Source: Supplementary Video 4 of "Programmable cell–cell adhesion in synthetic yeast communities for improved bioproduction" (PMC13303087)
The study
The authors build Saccharomyces cerevisiae strains lacking seven native flocculation and agglutination genes (007Δ), add back chosen adhesion genes, and combine them with pairs of auxotrophic strains designed to exchange metabolites, to test how adhesion and cross-feeding act together.

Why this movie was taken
It is one of a set comparing cocultures with and without FLO1, which encodes a surface protein that binds mannose on neighbouring cells. Both strains carry FLO1 in the 007Δ background: trp2Δ cells express sfGFP (green), trp4Δ cells express mRuby2 (red); the colours mark strain identity. They were mixed for 1 h in minimal medium, placed in a dish under a coverslip, and imaged by confocal microscopy (20× objective) at 30 °C. Single panel. Methods state one image every 30 min over 36 h; no clock or scale bar is visible in the frames supplied, and the file has more frames than that interval gives, so time per frame is uncertain.

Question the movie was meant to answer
How are the two strains arranged relative to each other, and does cell number change over time, where, and in which strain?

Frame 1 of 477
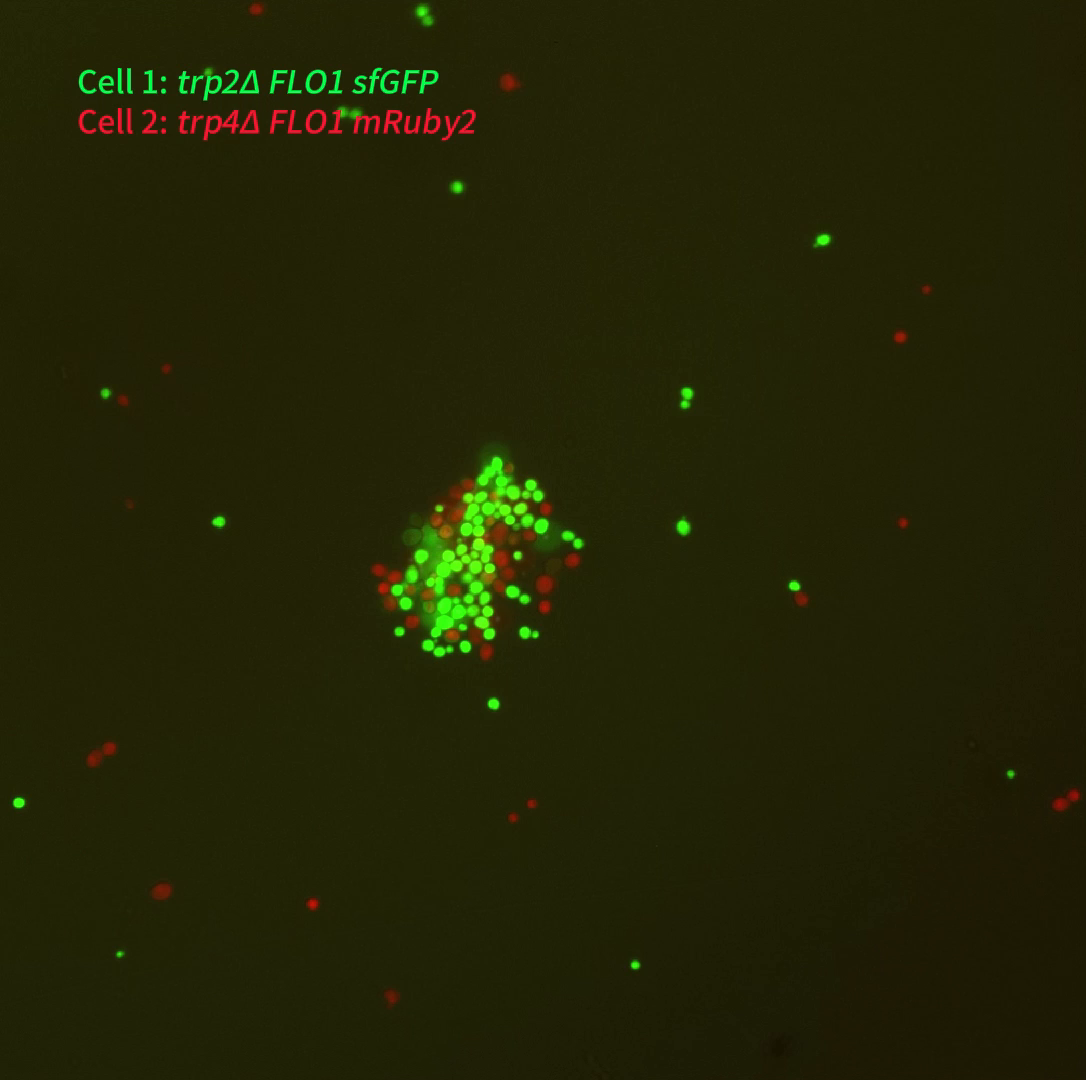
Two yeast strains, each unable to make tryptophan alone, are held together by Flo1, a wall lectin that binds mannose chains on neighbouring cells. Since every yeast wall carries mannan and both strains make Flo1, adhesion should not discriminate between them. From known yeast biochemistry, trp2Δ cells lack anthranilate synthase, while trp4Δ cells make anthranilate but cannot process it further. The likely exchange is that trp4Δ cells leak anthranilate, trp2Δ cells convert it to tryptophan, and some tryptophan returns. Leaked metabolites dilute quickly with distance, so the experiment probes whether contact keeps partners close enough to feed each other and divide.

At the start, Flo1 has already gathered roughly a hundred or more cells into one floc, presumably during the 1 h mixing. Both strains are interspersed in it, as non-selective binding predicts, although sfGFP cells form a dense core stretch and mRuby2 cells show in gaps and along the edges. The sfGFP cells look more numerous, but the dimmer mRuby2 and cells out of focus make the ratio uncertain. Outside, single cells and small pairs of either strain lie scattered, with few mixed pairs; these serve as an internal comparison. Some cells have small attached partners, possibly buds, but one frame cannot show growth.

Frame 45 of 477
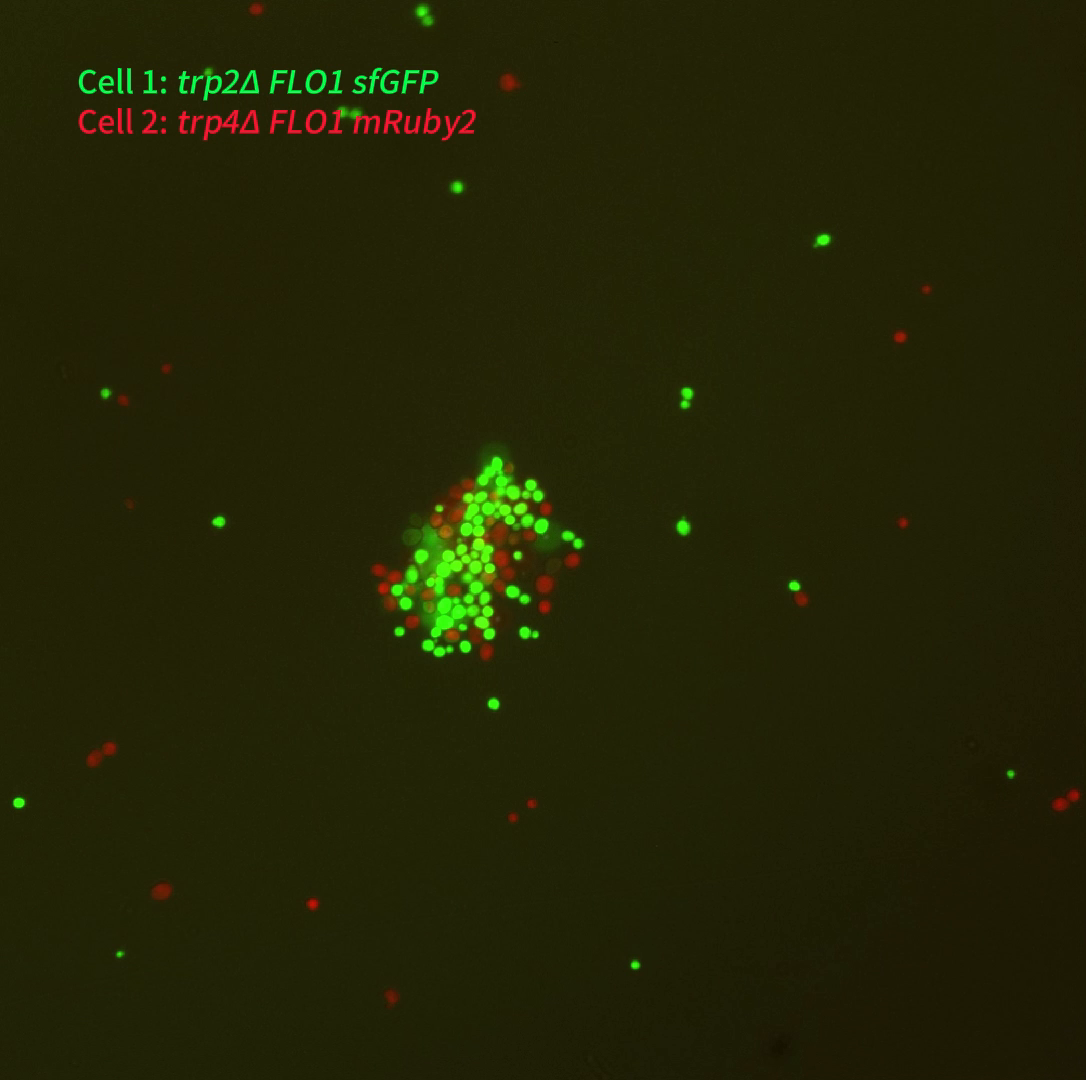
Neither strain has visibly grown, divided or moved. The floc keeps the same outline and the same arrangement of sfGFP and mRuby2 cells, the scattered singles and pairs stay where they were, and the small partners that might be buds are no larger, including those in the floc. The one clear mixed pair outside the floc is unchanged too, so contact with a partner has produced no visible growth there yet.

If real time passed, this would fit a lag: cells moved into minimal medium probably have to use up stored tryptophan, switch on amino-acid synthesis and build up leaked intermediates before either strain can bud. But the match is so exact, even for loose cells under the coverslip, that the movie may simply be holding its first image. I would therefore not take this stretch as evidence of a lag, of growth arrest or of how firmly Flo1 holds the floc together.

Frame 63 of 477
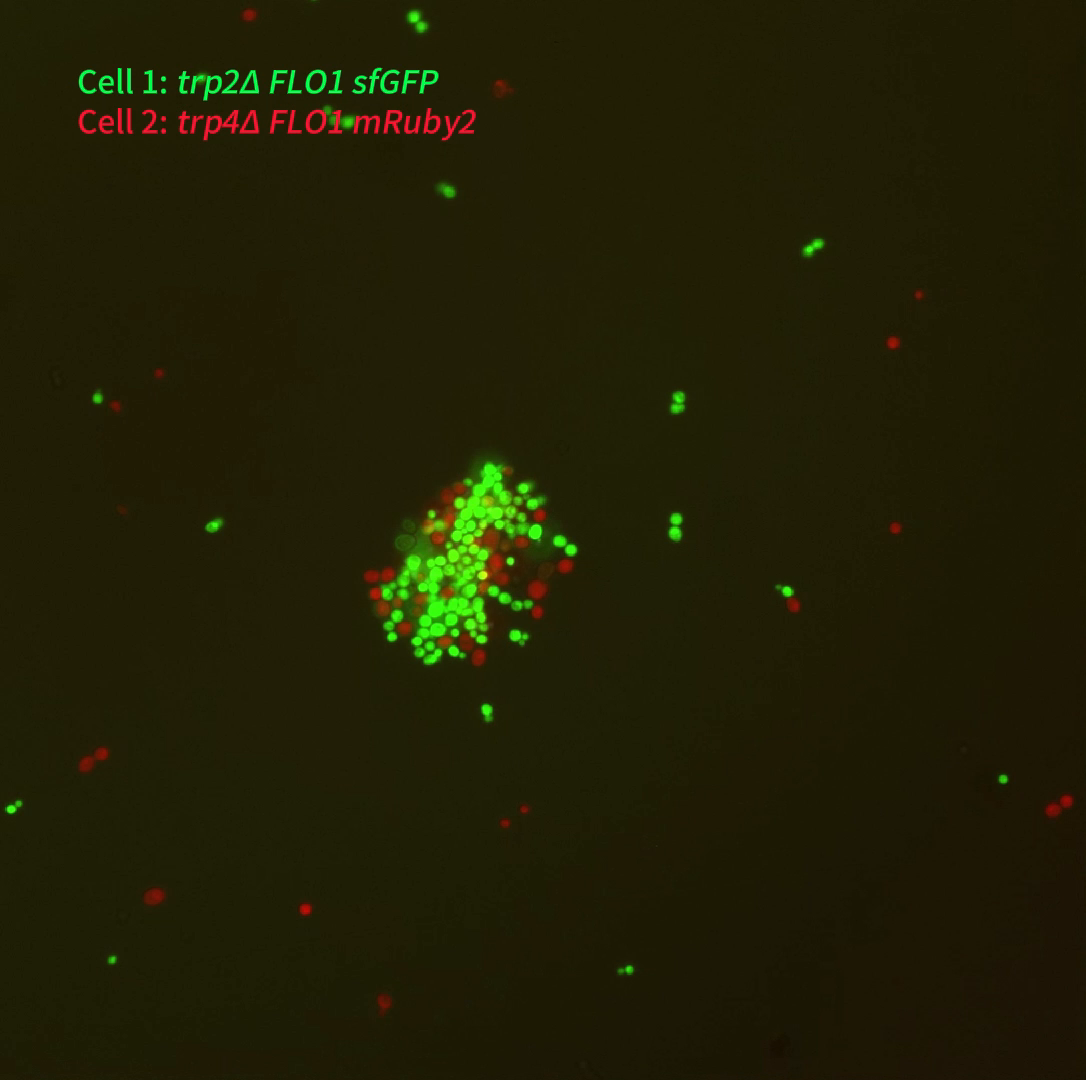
The trp2Δ cells have begun to bud, inside the floc and outside it, while the trp4Δ cells show no clear budding. Several lone sfGFP cells now carry a bud or have become near-equal pairs, and small partners on others have enlarged, so those were buds. In the floc, new sfGFP cells fill gaps along the core with little change in outline; daughters probably stay bound by Flo1 or not yet separated from their mothers. The mRuby2 singles and pairs remain as they were.

The sfGFP cell of the mixed pair gains a small bud, but so do cells with no visible partner, so contact is not required for this first round. Either trp2Δ cells are spending stored tryptophan, or anthranilate leaked by trp4Δ cells already reaches them through the medium. The trp4Δ cells need tryptophan itself, which trp2Δ cells probably keep for their own growth.

The picture changes only four times here, about 2 h at half-hourly imaging. The tiny bud on one lone trp2Δ cell enlarges at the very first change, while the mixed pair buds only at the last. There is thus little lag, which confirms that the earlier stillness was a held image and favours stored tryptophan for the first buds.

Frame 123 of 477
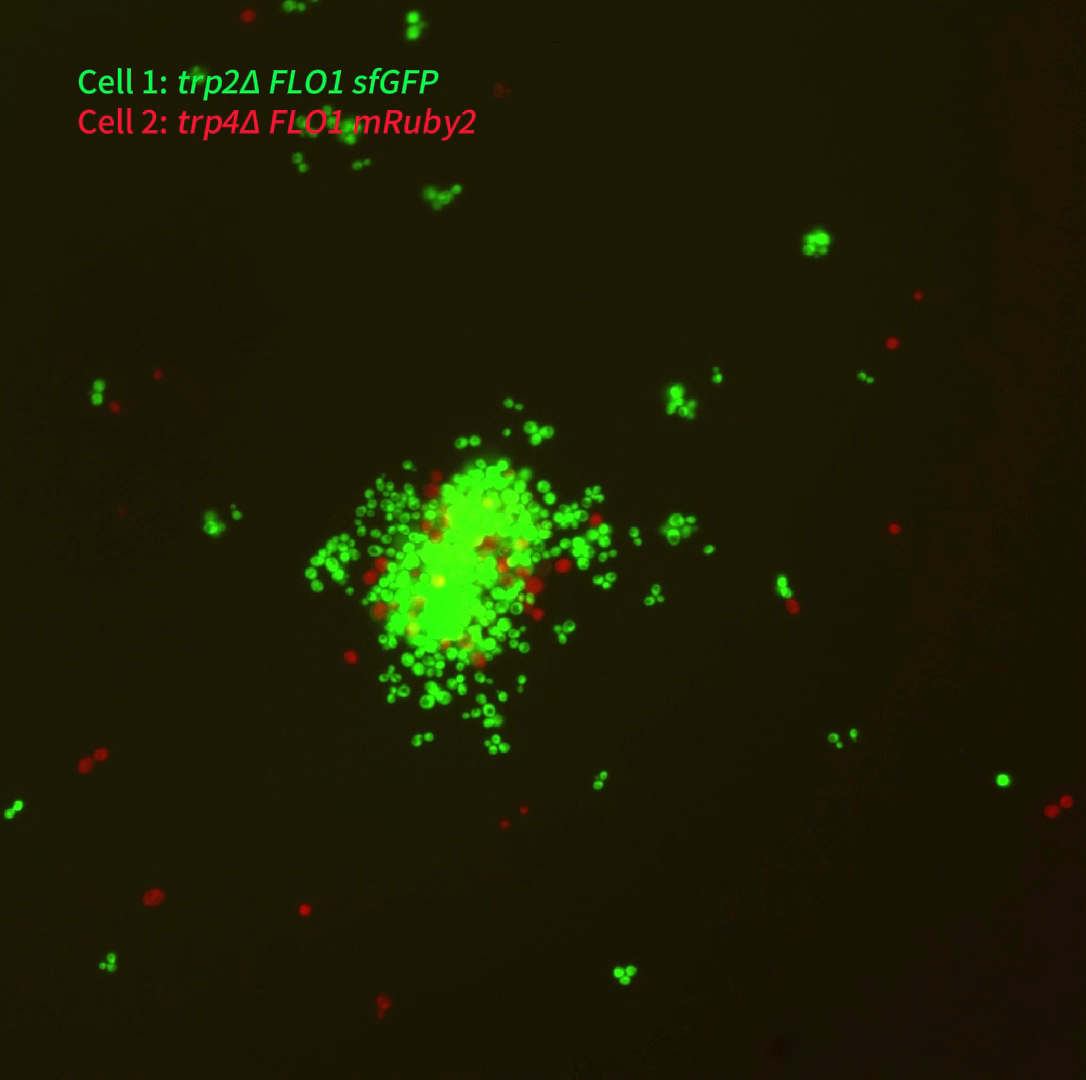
The trp2Δ strain is now multiplying strongly while trp4Δ still shows no clear division, so any exchange benefits one side so far. sfGFP cells first packed the floc within its old outline, then spilled outward, and the periphery is now fringed with loose clusters. Most lone trp2Δ cells or pairs have become groups of three to six, though a few barely grew. The floc seems to have gained more, as locally higher anthranilate from trp4Δ neighbours would predict, but its overlapping, saturated core cannot be counted. The trp2Δ cell of the mixed pair has done no better than unpartnered ones. Repeated division makes stored tryptophan alone a weaker explanation.

My earlier suggestion that daughters stay bound needs qualifying: sfGFP pairs now lie where there were none, and an mRuby2 cell sits just off the floc. Crowding probably pushes cells out faster than Flo1 retains them. Dark interiors in many fringe cells are probably vacuoles, which exclude cytosolic sfGFP.

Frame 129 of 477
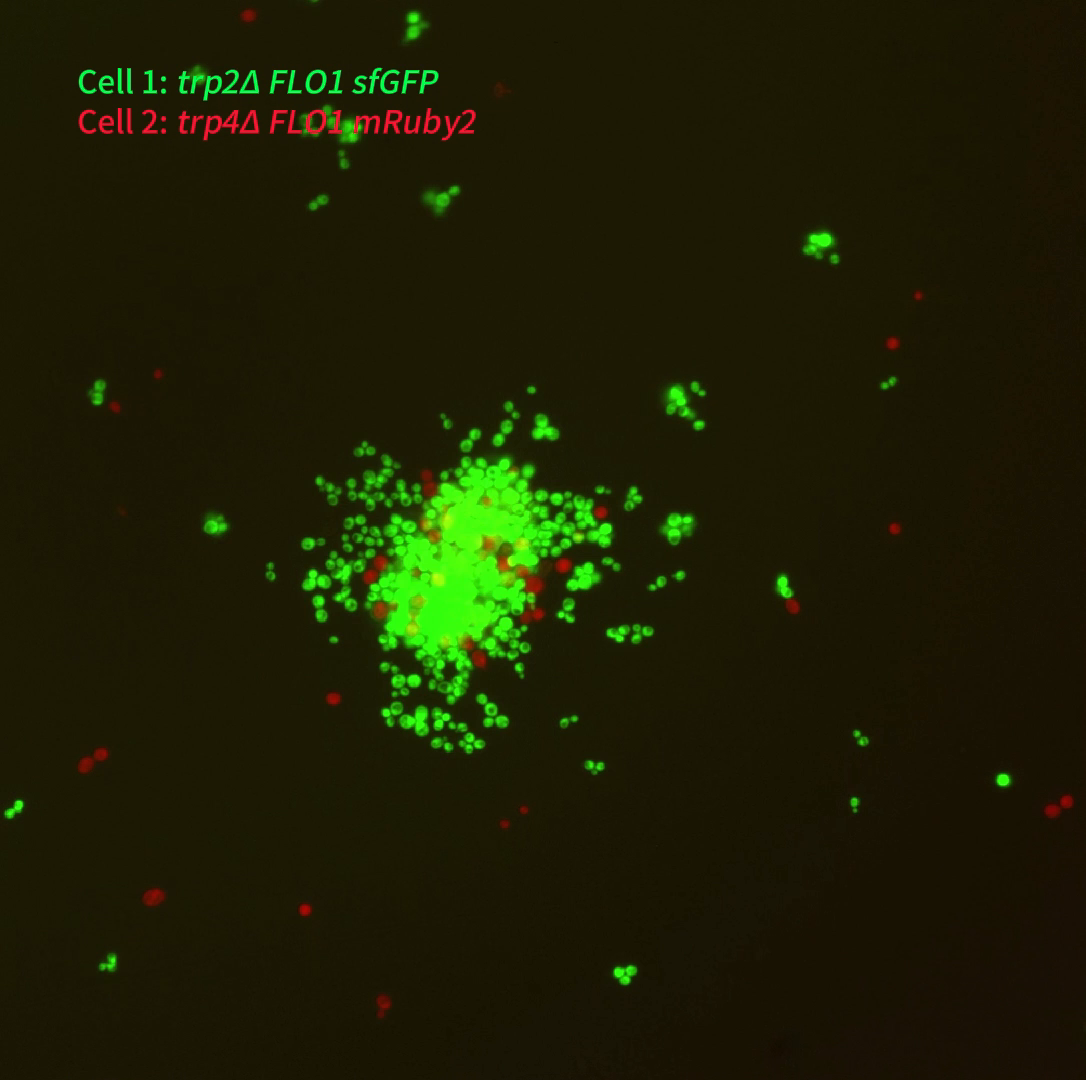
The trp2Δ cells are now dispersing more than multiplying. Between two consecutive images, probably half an hour apart, the compact fringe clusters loosen and sfGFP cells shift outward on several sides of the floc, while its dense core and most of its mRuby2 cells hold their places. Some cells have been added, but overlap hides how many, and rearrangement explains most of the wider outline. Because the spread has no common direction, a single current is unlikely.

My crowding explanation now looks incomplete: small isolated sfGFP groups also loosen or shift, without a packed floc behind them. Recently formed daughters probably separate from their mothers and bind too weakly, through Flo1 or to the dish, to stay put; slight fluid movement could do the rest.

The trp4Δ cells show no clear division. The one already off the floc has moved farther away, while distant singles and pairs stay fixed. The mixed pair is also unchanged, so contact still brings no visible advantage there.

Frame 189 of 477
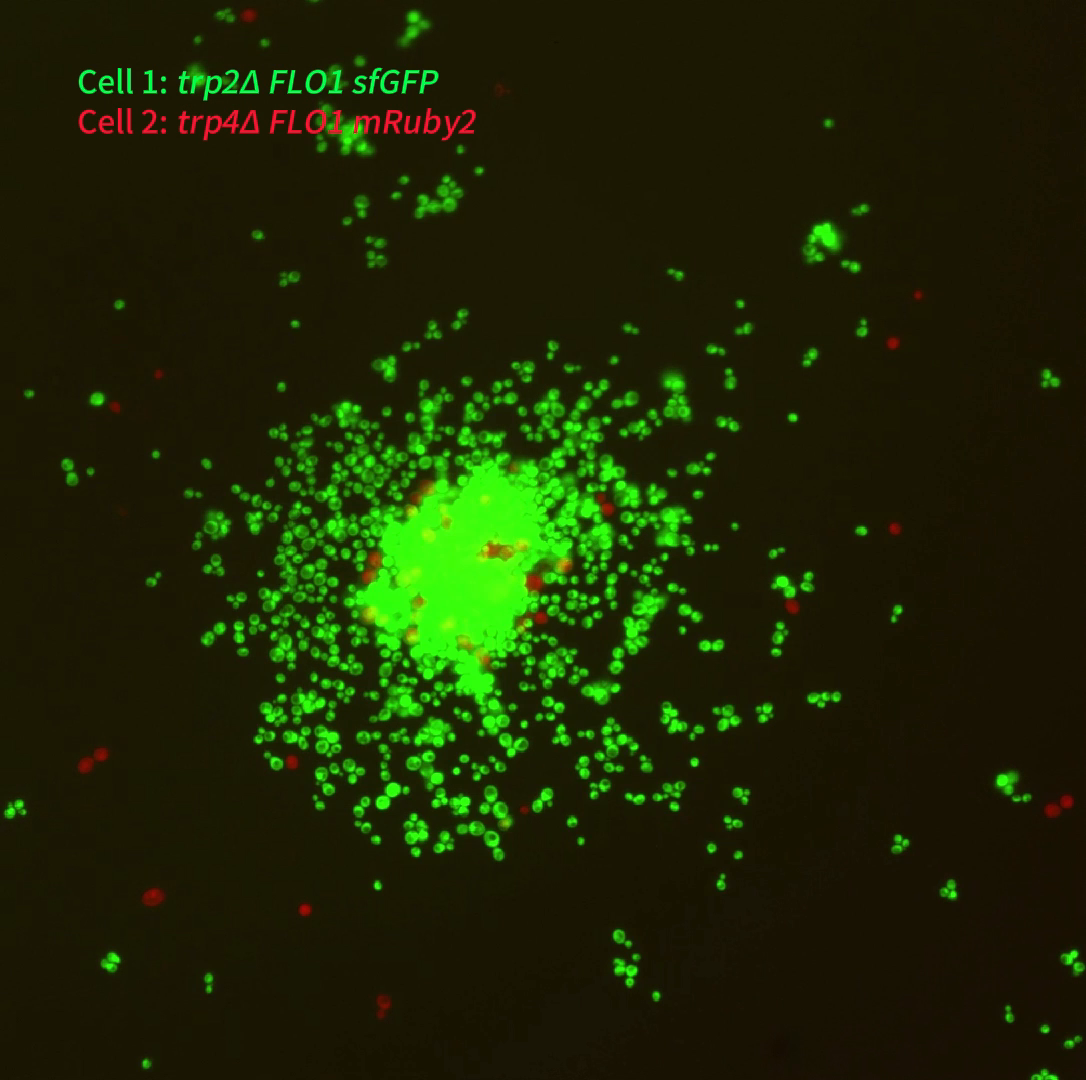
The trp2Δ strain keeps multiplying while trp4Δ cells persist without clear division, so the community is growing from one side only. Around the floc, sfGFP cells now form a broad halo of singles, pairs and small clumps, with far more cells than rearrangement could supply. The core is also denser, hiding some mRuby2 cells, so their apparent loss is not evidence of death. Distant sfGFP groups grow more modestly, and one lone trp2Δ cell that had lagged has finally divided.

A likely driver is that tryptophan normally inhibits anthranilate synthase; starved trp4Δ cells would lose that brake and could leak anthranilate without growing. Little tryptophan probably returns.

The halo spreads gradually in all directions, and the non-dividing mRuby2 cell just outside the floc travels outward with it. Weak attachment of daughters is therefore not the whole story: growth pressure or local flow moves loose cells, while Flo1 probably holds the core. In still medium, separated cells may collide too rarely to re-flocculate.

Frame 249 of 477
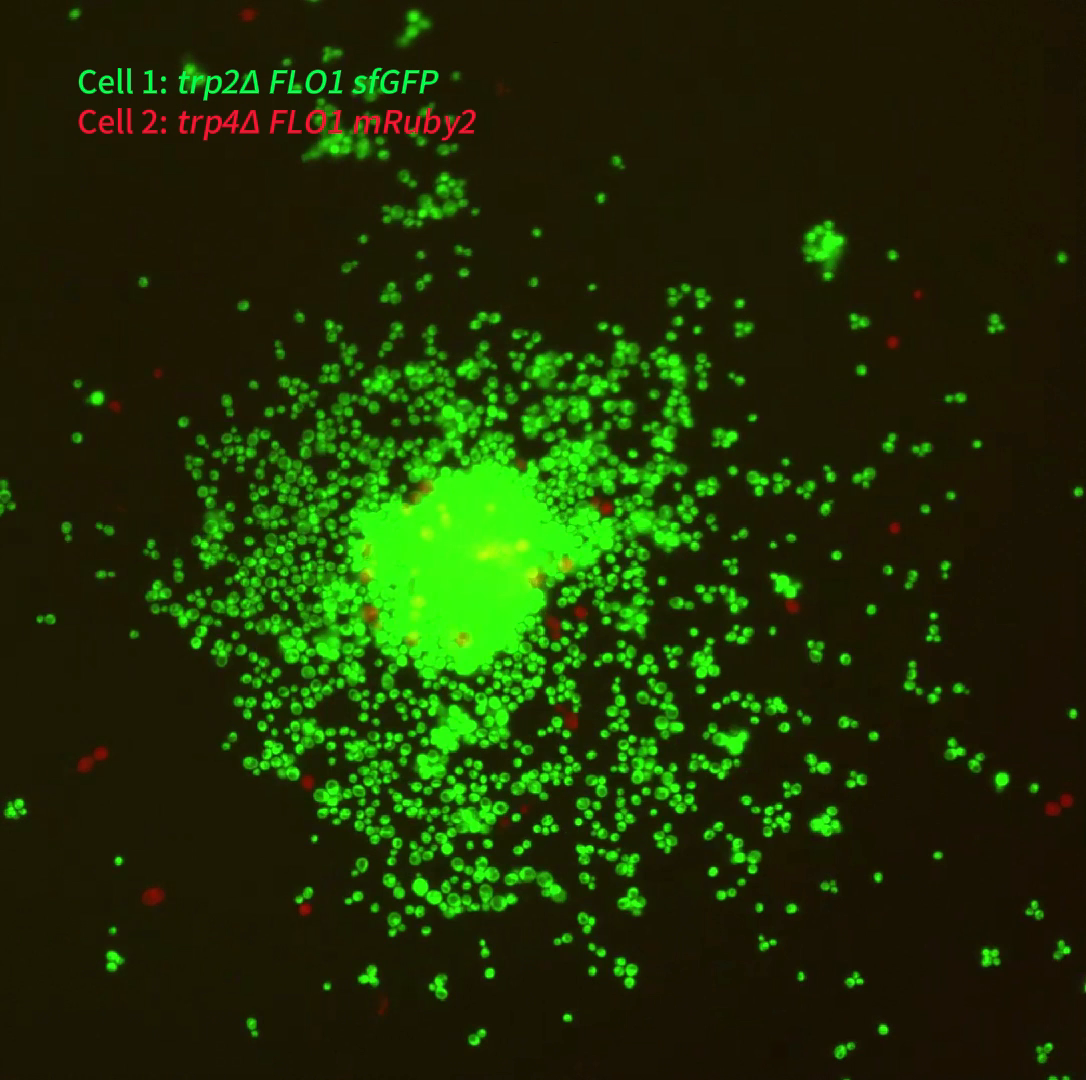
The trp2Δ cells keep multiplying, but fewer trp4Δ cells now stay with them, so growth is probably eroding the mixed arrangement that Flo1 built. The sfGFP halo is fuller and wider, while the core becomes rounder and covers most of its remaining mRuby2 gaps. I see no clear trp4Δ division.

My earlier view that Flo1 holds the core needs narrowing: several mRuby2 cells at the floc's margin separate and move outward, and an sfGFP clump joined to the floc pulls away, still partly clustered. Cells dividing behind them probably push them off, though flow could help; adhesion holds better in the interior than at the surface.

Distant sfGFP groups differ: one has grown into a larger clump, another has barely changed, and some have drifted away. Patchy anthranilate supply is possible, but movement prevents a clean comparison.

The trp4Δ strain also begins to lose cells. One far from the floc, with a small partner that never grew, shrinks and loses about half its mRuby2 late in the interval, with nothing covering it; it is probably dying of tryptophan starvation. The mixed pair's trp4Δ cell keeps its size, and halo cells settling beside another lone trp4Δ cell have not visibly made it divide.

